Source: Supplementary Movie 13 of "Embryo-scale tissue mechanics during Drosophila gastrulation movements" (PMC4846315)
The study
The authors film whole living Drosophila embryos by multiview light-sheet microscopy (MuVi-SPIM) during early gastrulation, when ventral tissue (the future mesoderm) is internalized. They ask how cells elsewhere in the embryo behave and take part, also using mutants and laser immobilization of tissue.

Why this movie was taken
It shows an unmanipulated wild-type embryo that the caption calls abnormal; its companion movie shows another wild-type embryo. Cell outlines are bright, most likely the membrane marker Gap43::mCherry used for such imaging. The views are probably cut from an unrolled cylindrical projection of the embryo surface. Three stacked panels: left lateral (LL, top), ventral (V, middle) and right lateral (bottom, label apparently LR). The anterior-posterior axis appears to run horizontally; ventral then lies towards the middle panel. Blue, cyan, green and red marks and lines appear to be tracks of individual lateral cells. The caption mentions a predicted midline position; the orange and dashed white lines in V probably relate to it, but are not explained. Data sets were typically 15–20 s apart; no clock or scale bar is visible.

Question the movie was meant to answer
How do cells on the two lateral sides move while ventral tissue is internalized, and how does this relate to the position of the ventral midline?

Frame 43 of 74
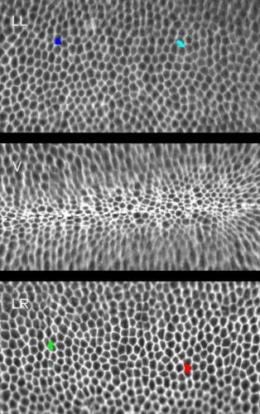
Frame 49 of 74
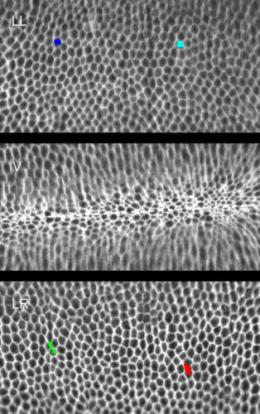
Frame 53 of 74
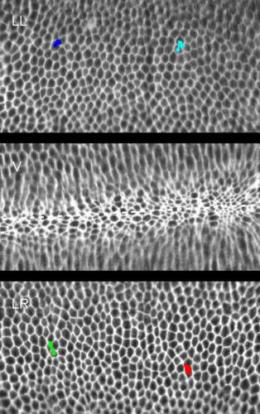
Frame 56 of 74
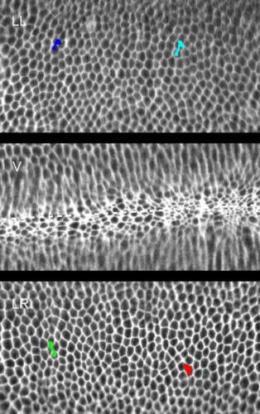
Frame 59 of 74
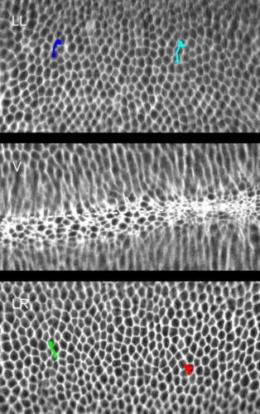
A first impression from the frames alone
The stretch that constricts well early partly reopens and folds last, while the laggard fan end folds first. In frames 40-43 the stretch away from the fan forms a narrow strip with many tight, bright-edged apices, while cells at the fan end are still being drawn out toward the strip. From about frame 44 many far apices look round and open, and some widen through frame 61. The furrow nevertheless opens at the fan (61-63) and reaches the far stretch only in 64-66. Early constriction therefore does not predict where the sheet buckles. Wild-type ventral constriction is usually described as ratcheted, so sustained reopening in a large group of cells is unusual. Possible causes are a tug of war along the strip, loss of myosin coupling, or stretching by the sideways slip of that end. The overlaid midline could make the early line look brighter.

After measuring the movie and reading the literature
Early-tightening cell strip stalls, then folds last
In one fly embryo filmed from the belly side, tissue in one part of the future furrow stopped shrinking at a little under half its size and folded last, while the other end kept shrinking and folded first; most of it did not reopen, although some single cells and one or two small patches did widen.

Mesodermal cells shrink their apices, then the sheet folds inward. The first reader saw a far stretch constrict early, reopen, and fold after the lagging 'fan' end. Limits first: there is no myosin signal, only six left-hand cells could be tracked clear of the overlay, and this is one embryo.

The order of folding is right. The slit opens at the right-hand fan in frame 62 and runs left, reaching the left edge by frames 65-67. The early 'tight bright strip' is partly misleading: a dashed midline is drawn over apices from frame 39, and the strip later slides through it. Before that the middle of the strip did have the smallest apices.

Sustained group reopening is not supported. Of nine patches set at frame 44, nine were smaller at frame 56. Fractional area fell alike to frame 38, then the left and middle stretch levelled off at 0.37-0.47 while the fan went on to 0.23. The method recovers a known dilation. Some measurements go the other way. One of nine patches in that set, and two of nine in a second set, regrew from frame 52 to 60, by up to 18%, at x 50-75. About 16 of 38 tracked left-hand cells grew by more than 20%, against 8 that shrank as much. Excluding cells near the dashes brings the x 60-120 median from 1.19 to 1.01, but on five cells. A small local widening is therefore possible.

The strip also shortens along the axis from about 245 to 200 px, then re-lengthens to about 237 px, while lateral tissue changes 1-8%. This could make cells look rounder; that link is untested.

In Movie 3 a short left-hand stretch also stalls and folds after its right-hand neighbours; in Movie 12, 0 of 8 patches stall. In Movie 3 the fold does not start where area is smallest, so area does not generally predict fold position.

The paper plots the average plateau (Fig. 1c) and uses this movie for the midline shift; Figures 2, 3, 5 and 6 were not opened. Published work reports a propagating furrow despite uniform constriction and expansion of some cells when folding is late, which covers most of the finding.

My reading is uneven completion of constriction in tissue waiting for a propagating fold. The cause is inferred. What remains is a stalled stretch, right-to-left folding and ventral axial re-lengthening in one embryo.

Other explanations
(1) True reopening of part of the far stretch. For: 17-18% regrowth at x 50-75 from frame 52 to 60; about 16 of 38 left cells grew by more than 20%, 8 shrank that much. Against: 9 of 9 frame-44 patches were smaller at frame 56; off-line x 60-120 cells 1.01 (n=5). As a small local event about 35%; as a sustained group event about 15%.
(2) Overlay as the whole story. For: line onset at frame 39 coincides with the 'narrow strip'. Against: fold order and stall remain after inpainting. About 5%.
(3) Different cells or sampled depth. For: apices sink in frames 61-63. Against: patches are followed continuously before then. About 10%.
(4) Loss of myosin coupling. Untestable in a membrane-only movie. About 10% as a contributor.
(5) Sideways slip stretching the far end. For: slip is 13 px left versus 4 px right. Against: most patches narrow across. About 20% as a contributor.
(6) Axial pull from germband extension or the posterior end. For: the strip re-lengthens by 18% and its right-hand point moves about 26 px right. Against: lateral tissue lengthens only 1-8%. No posterior movement was measured. About 35% as a contributor.

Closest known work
PMC8284804 (2021; opened, passages read) is nearest. Same: when constriction runs past the usual invagination time, constricted cells keep constricting and cause others to expand; a similar effect is noted for delayed or failed furrows. Differs: optogenetic or inhibitor-treated embryos and a model.
PMC9187723 (Fierling 2022; opened, passages read). Same: the furrow propagates along the axis although myosin and constriction are uniform and form no wave. Differs: it starts mid-embryo and spreads to both poles; here, within the field, it starts at the right-hand fan and runs left.
Left as new: a stalled stretch in an unmanipulated off-midline embryo, right-to-left folding within the field, and ventral axial re-lengthening, all from one embryo.
PMC8896829 and PMC7403717: abstracts only, not opened.

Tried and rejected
Minimum-band watershed area suggested reopening (left bin 30 to 43 square px, frames 44-56), but it changes cells and includes dashes. Selecting cells by roundness at frames 55-58 favours large apices; replaced by selection at frame 44, which still loses small cells. The first flow run returned nothing. Registration shows no whole-panel jump at frame 39. Saturation reaches about 1% of pixels in frames 57-62, so small bright apices may be missed. Peripheral patches in a check near the panel border gave implausible areas and were not used. Frame interval and pixel size are not given, so no speeds. Movie 12 has a thick dashed line and low contrast, so its negative is weak. Movie 3's stalled patch lies near the time label, though the patch at x 30-40 under the same label does not stall.

